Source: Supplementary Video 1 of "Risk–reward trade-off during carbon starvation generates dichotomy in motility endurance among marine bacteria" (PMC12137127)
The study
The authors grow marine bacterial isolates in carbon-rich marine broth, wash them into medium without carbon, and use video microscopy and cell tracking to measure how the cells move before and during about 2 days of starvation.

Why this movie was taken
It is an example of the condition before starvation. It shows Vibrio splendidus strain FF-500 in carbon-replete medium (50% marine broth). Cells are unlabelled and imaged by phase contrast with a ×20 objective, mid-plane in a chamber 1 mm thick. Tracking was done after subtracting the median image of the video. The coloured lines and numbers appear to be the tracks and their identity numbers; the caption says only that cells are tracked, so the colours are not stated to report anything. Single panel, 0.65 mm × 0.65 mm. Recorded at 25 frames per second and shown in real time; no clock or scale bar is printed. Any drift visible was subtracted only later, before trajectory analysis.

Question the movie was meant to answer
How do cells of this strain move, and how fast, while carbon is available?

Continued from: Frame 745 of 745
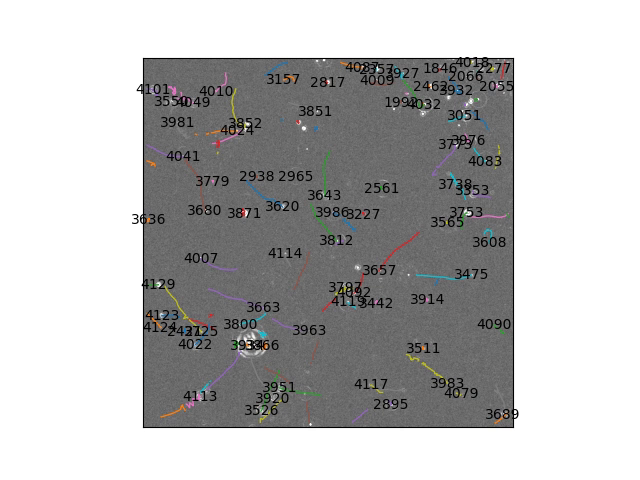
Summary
Fed *Vibrio splendidus* cells swim by flagellar thrust, probably from a sodium-driven polar motor fuelled by broth respiration; neither flagella nor ion gradient is visible. By 3.8 s, many cells were crossing the field in different directions while some spots only drifted at about 2 µm/s, so flow cannot explain the swimming. Moving cells typically advanced at about 40 µm/s in projection, and many runs at 45–55 µm/s persisted to 29.8 s without population-wide slowing.

Cells changed direction by retracing, sharp turns or smooth bends. Cell 624 backed up and turned near a right angle at about 8.2 s, shuttled from about 10 to 13.5 s, then ran away. Cell 1699 made a nearly straight run of roughly 300 µm, ending near 20 s. At about 21.7 s, cell 2468 backed up briefly, turned near a right angle and ran roughly 270 µm, leaving by 27.7 s. Motor switching thus probably alternates local reorientation with dispersal. Cells also left mid-field, probably by swimming out of focus, so tracks capture only slices of three-dimensional paths.

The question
The movie answers largely. Many fed cells swim in straight or gently curved runs, interrupted by reversals and sharp turns (frames 95, 233, 447, 575 and 745). Among moving tracks the median projected speed is about 40 µm/s, with the middle half at roughly 30–48 µm/s and no trend over 30 s; some objects just drift. In the companion recording of this strain after 23 h of starvation, sampled frames show no track trail longer than 20 µm, against over a quarter of the trail pieces here, so the long paths report motility rather than a tracking artefact.

It does not give a reliable motile fraction or turning rate. Projection hides motion along the optical axis; passing swimmers take the numbers of resting objects (24, 1284, 2508), and broken tracks distort counts. Run-reverse-flick is plausible but unproven.

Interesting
1. Two kinds of turn appear. About a third of turns sharper than 60° lie close to full reversal and the rest spread broadly. Cells 624, 1366, 2361, 2453, 2468 and 3773 each backed up over their own path and then turned onto a new line, the run-reverse-flick order known in *V. alginolyticus* (PMC4640873). Yet cells 639 and 3475, and 624 later, retraced without a visible flick. Flicking could be conditional, perhaps depending on thrust or hook stiffness. Confidence is moderate for the two turn types, low for mechanism. Fast three-dimensional tracking with labelled flagella would test it.

2. Shuttling may be episodic. Cells 624 and 3475 retraced their paths, then dispersed. CheY phosphorylation could fluctuate, or random switching could produce such bouts. Confidence is low to moderate. Long single-cell tracks, compared with a random-switching model and a *cheY* mutant, would distinguish these.

3. Fed cells may differ in motor output. Cells 84, 1373 and 3373 held about 30–35 µm/s for 5–10 s; a 50 µm/s swimmer slanted enough to look that slow should have moved some 200 µm or more along the optical axis and been lost. Spots such as 313 and 1965 barely moved and may be non-motile cells or debris. Confidence is moderate for slower swimmers, low for the spots. Three-dimensional speeds combined with membrane, viability and flagellar stains would test this.

